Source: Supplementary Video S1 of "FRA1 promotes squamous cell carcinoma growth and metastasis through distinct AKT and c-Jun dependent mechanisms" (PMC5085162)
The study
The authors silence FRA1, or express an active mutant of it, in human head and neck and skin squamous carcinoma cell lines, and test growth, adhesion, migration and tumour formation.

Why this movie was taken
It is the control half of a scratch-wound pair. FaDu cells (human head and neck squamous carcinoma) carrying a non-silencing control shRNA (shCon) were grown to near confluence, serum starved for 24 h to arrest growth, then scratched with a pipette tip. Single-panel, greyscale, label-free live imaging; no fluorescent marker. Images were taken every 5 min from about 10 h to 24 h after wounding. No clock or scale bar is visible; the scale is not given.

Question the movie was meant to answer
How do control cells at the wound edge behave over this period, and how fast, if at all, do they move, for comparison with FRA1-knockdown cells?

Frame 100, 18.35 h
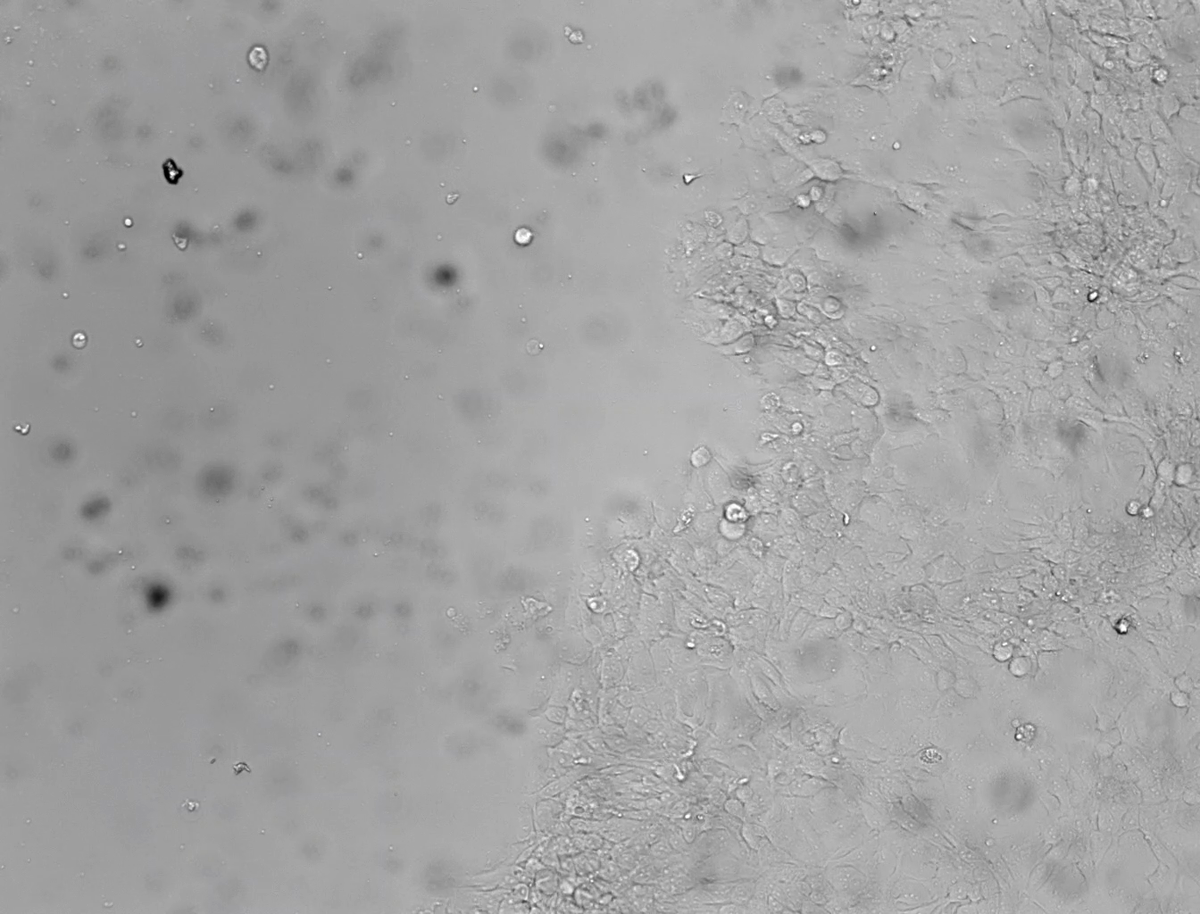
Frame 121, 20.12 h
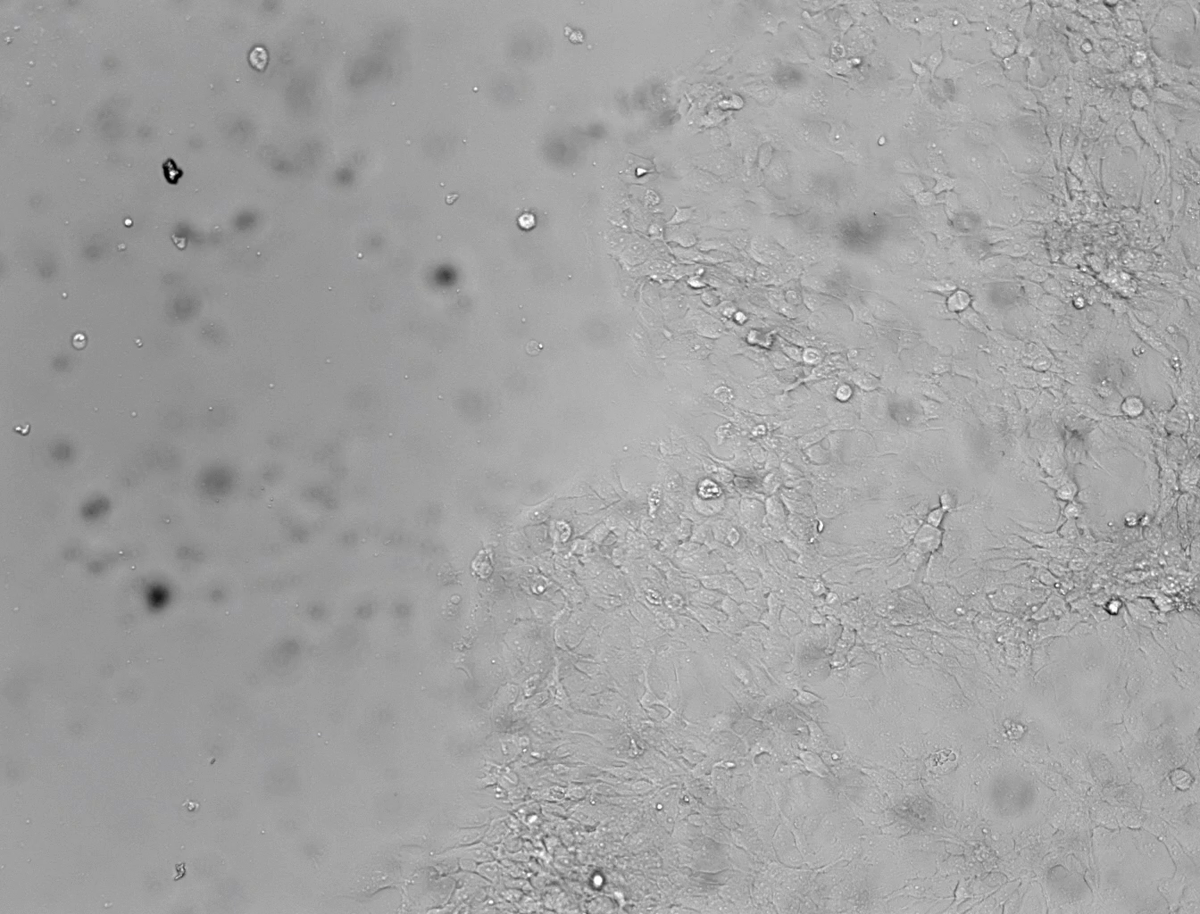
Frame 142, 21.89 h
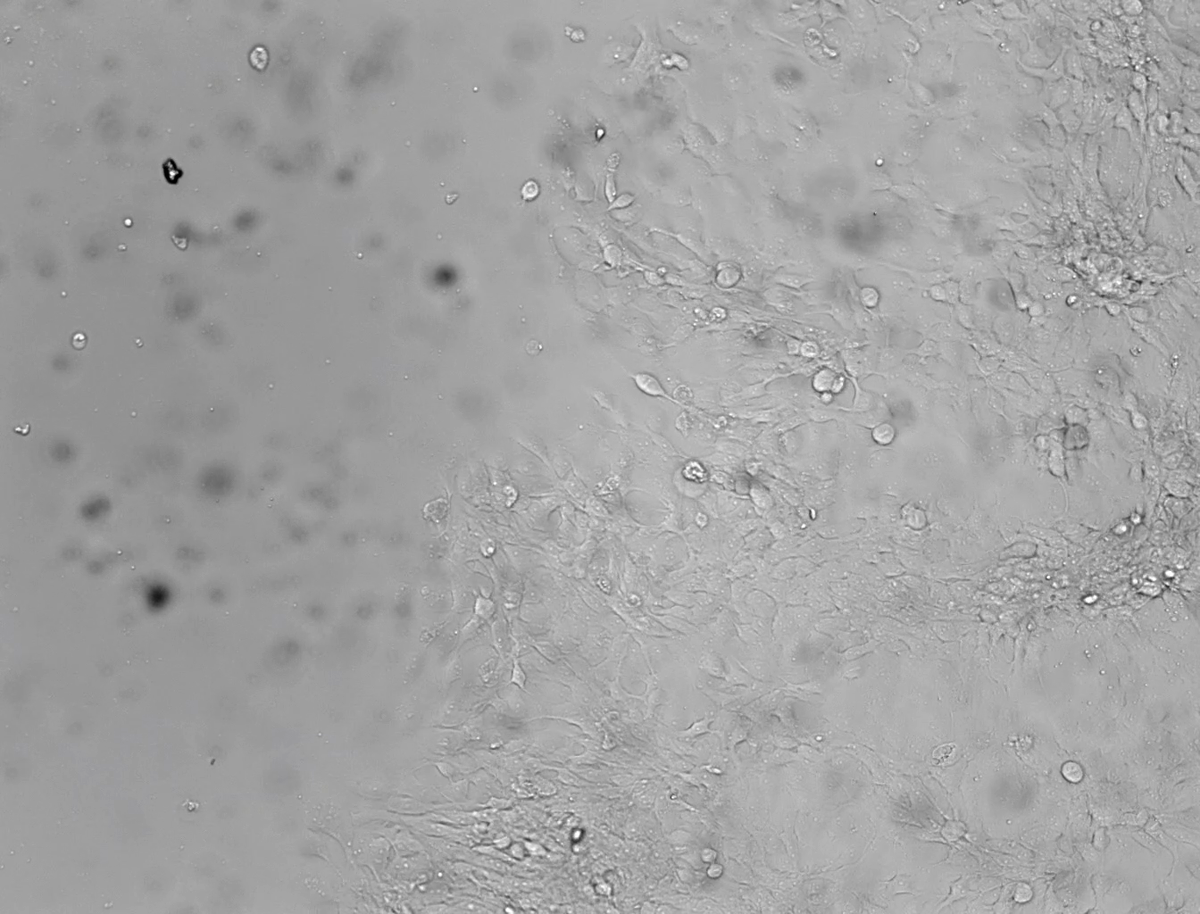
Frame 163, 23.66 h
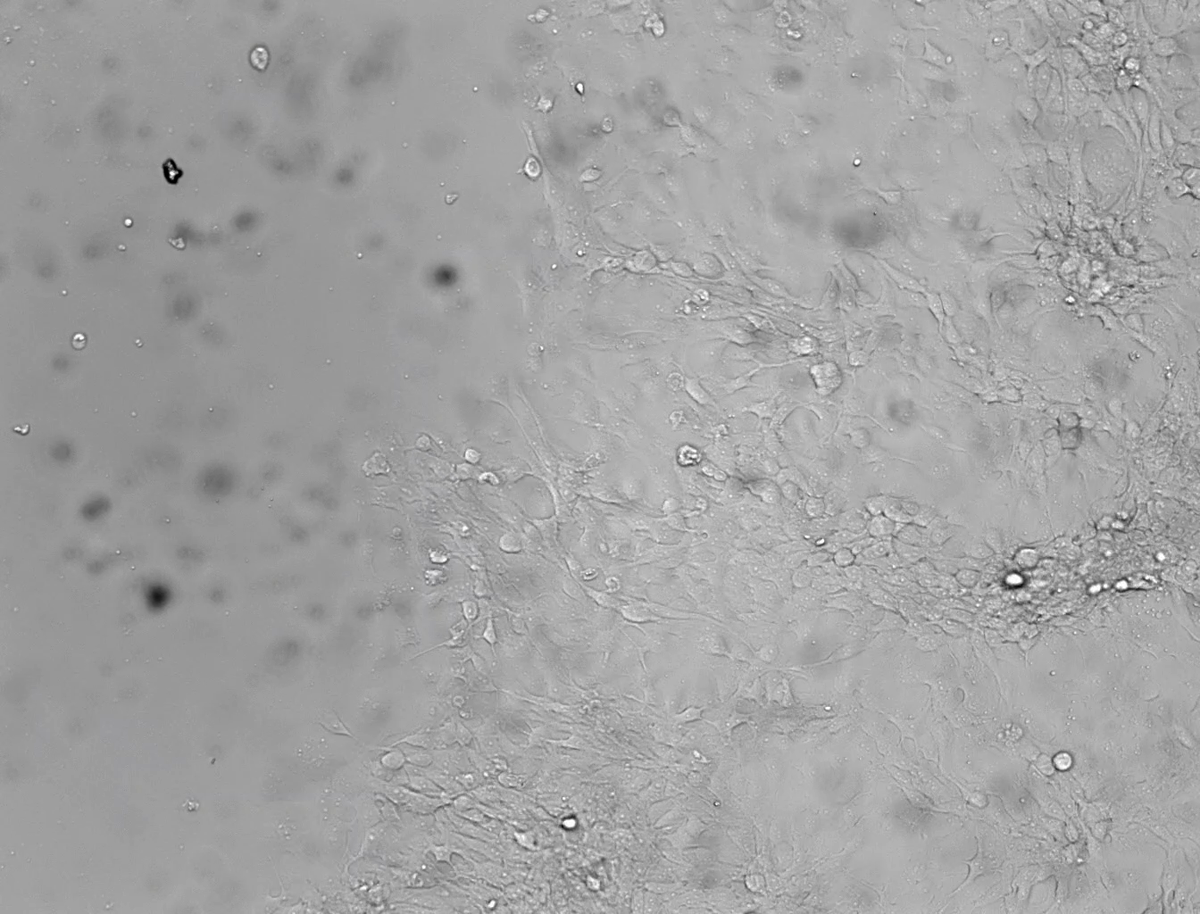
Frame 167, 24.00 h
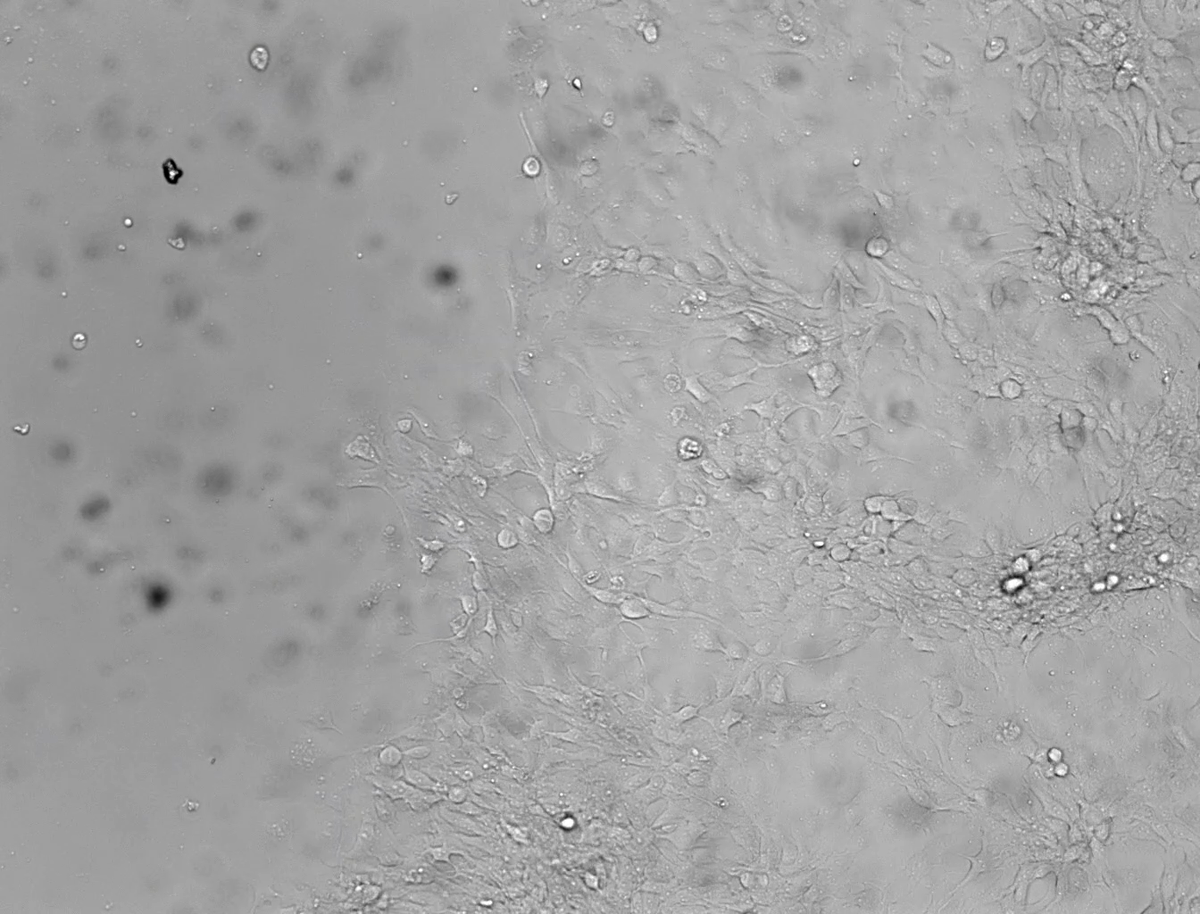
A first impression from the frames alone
The flat sheet condenses into a band and an aster-like knot with smooth clearings between them. Seen: an even polygonal layer at 10 h gives way from about 19-20 h to a dense band, a knot with cells radiating from it, and intervening patches with few visible cell borders. The band thickens and a very refractile mound grows at its wound-facing end after about 22.4 h. Known from other work: contractile cell layers can pull away from their substrate and gather into aggregates when cell-cell tension exceeds adhesion. Inference: a dewetting-like instability may be starting behind a migrating front, which matters because FRA1 is linked to adhesion genes. Label-free contrast cannot show whether the clearings are bare dish or very thin cells.

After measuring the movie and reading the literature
Dense band compacts while neighbouring cells thin out
In the one control movie available, a crowded strip behind the moving edge of a scratched cancer-cell sheet packed to about 60% of its earlier area while the ground beside it appeared to stay covered by flat, stretched cells rather than tearing open.

What cannot be tested comes first: this is one control field without height, force, membrane or myosin data, and without an unwounded sheet. The cause is therefore unknown.

The first reader saw a flat sheet turn into a band, an aster-like knot and clearings, and proposed early dewetting. The band holds up, the knot does not hold up as condensation, and the dewetting reading is possible but weak.

The band is real. Drift is negligible and its texture doubles. Tracked tissue there ends at 0.56-0.60 of its frame-81 area under four tracking settings. Of 36 independent tiles, 22 expand and 4 compact in frames 81-167; three of the four lie in the band and one in a small cluster at the bottom that was not in the finding. Compacting deep tiles rise from 0 of 56 early to 17 of 56 late. Late flow enters the band from above and below. A bright mound at its end is a group of rounded, fragmented-looking bodies.

The knot region is highly textured from the start and does not lose area; radiating cells are seen.

The three clearings are thin rather than shown to be open. They keep about twice the texture of bare dish and at least 2.5 times its activity. None of 418 deep tiles looks bare in frames 81-161, while the test finds the open wound in frame 1. Three bare-like tiles lie near the new front, and smaller gaps would be missed. Stretching peaks at 13.4-17.6 h, before the reported onset. The top clearing was wound at 10 h.

Evidence on dewetting is split. The upper clearing grows about 1.5-fold while the band shrinks, which favours pulling; the lower does not, and after frame 125 neither does.

The knockdown movie shows no compaction (0 of 24 tiles), but its tissue moves only about 11 px, and the control showed none after 33 px. It says nothing about FRA1.

The passages read report closure and speed only. Fig 2C shows crowded patches in control sheets at 0 h and 24 h, and Fig 3F siCon shows some at 18 h, undiscussed. The nearest opened paper, PMC8478414, shows contractile layers gathering by true retraction in confinement; what remains here is one strip compacting behind an advancing front.

Conclusion: an initially patchy sheet probably stretches unevenly and one strip then compacts. Pulling or crawling is inference. Height maps, myosin inhibition, a death marker and unwounded starved sheets would decide.

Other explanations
1. Early dewetting-like instability (about 18%). For: band compaction (3 of 36 tiles), inflow from two sides, a sharp band border with strands across the clearing; the upper clearing grows 1.47-1.55 over frames 81-167 while the band shrinks, which fits material being pulled out of it. Against: the lower clearing stays at 1.00-1.04 over the same frames; from frame 125, when the band shrinks to 0.74, both are at 0.98-1.02; no enclosed bare tile deep in the sheet; front still advances.
2. Local piling by rounding, death or extrusion (about 12%; may coexist). For: the mound is made of rounded or fragmented bodies. Against: area loss begins before frames 143-153. No death marker, so untested.
3. Starvation, density or seeding effect independent of the wound (about 7%). For: patches at 0 h in Fig 2C. No unwounded control, so untested; the knockdown movie does not exclude it.
4. Tracking, focus or drift artefact (about 3%). Against: four tracking settings agree, drift 0.3 px or less. Vertical piling could bias in-plane tracking.

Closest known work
Nearest opened: PMC8478414 (passages read). Rat embryonic fibroblast layers retract and gather at pattern centres on soft substrate, needing contractility and cell-cell adhesion; it cites active dewetting of MDA-MB-231 layers with inducible E-cadherin (Perez-Gonzalez 2019, not opened). Same: a layer gathers into dense places. Differs: confined, soft, true retraction, no advancing front. Left as new: one strip compacting behind an advancing carcinoma front on a culture dish without detected holes.
PMC11908352 (passages read): spreading MCF10 DCIS spheroids keep a dense core in a spreading layer. Differs: starts from a spheroid; IRSp53.
PMC12262410 (abstract only): valve endothelial fissures beside dense aggregates; RhoA/ROCK. Differs: true fissures, 3D gel.
PMC13469578 (search abstract, not opened): model of spontaneous holes in MDCK layers.
No match for FaDu wounds or FRA1 in 3 searches; all 10 searches were used, so the last one on active dewetting did not run.

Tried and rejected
Knot as a compaction centre: rejected. Knockdown movie as a negative control: rejected after matching displacement (0 of 24 tiles at ~11 px; control also 0 of 56 at ~33 px). Flow along the band to one centre: not found, its sign varies between windows. Comparing raw texture between the movies: dropped, different contrast and odd first frame. 'Clearings do not grow while the band compacts': narrowed, because the upper one grows 1.47-1.55 over frames 81-167. Movie swap: unlikely, tissue speeds 10-18 px/h here and 3-5 in the other, though that uses the paper's own result.

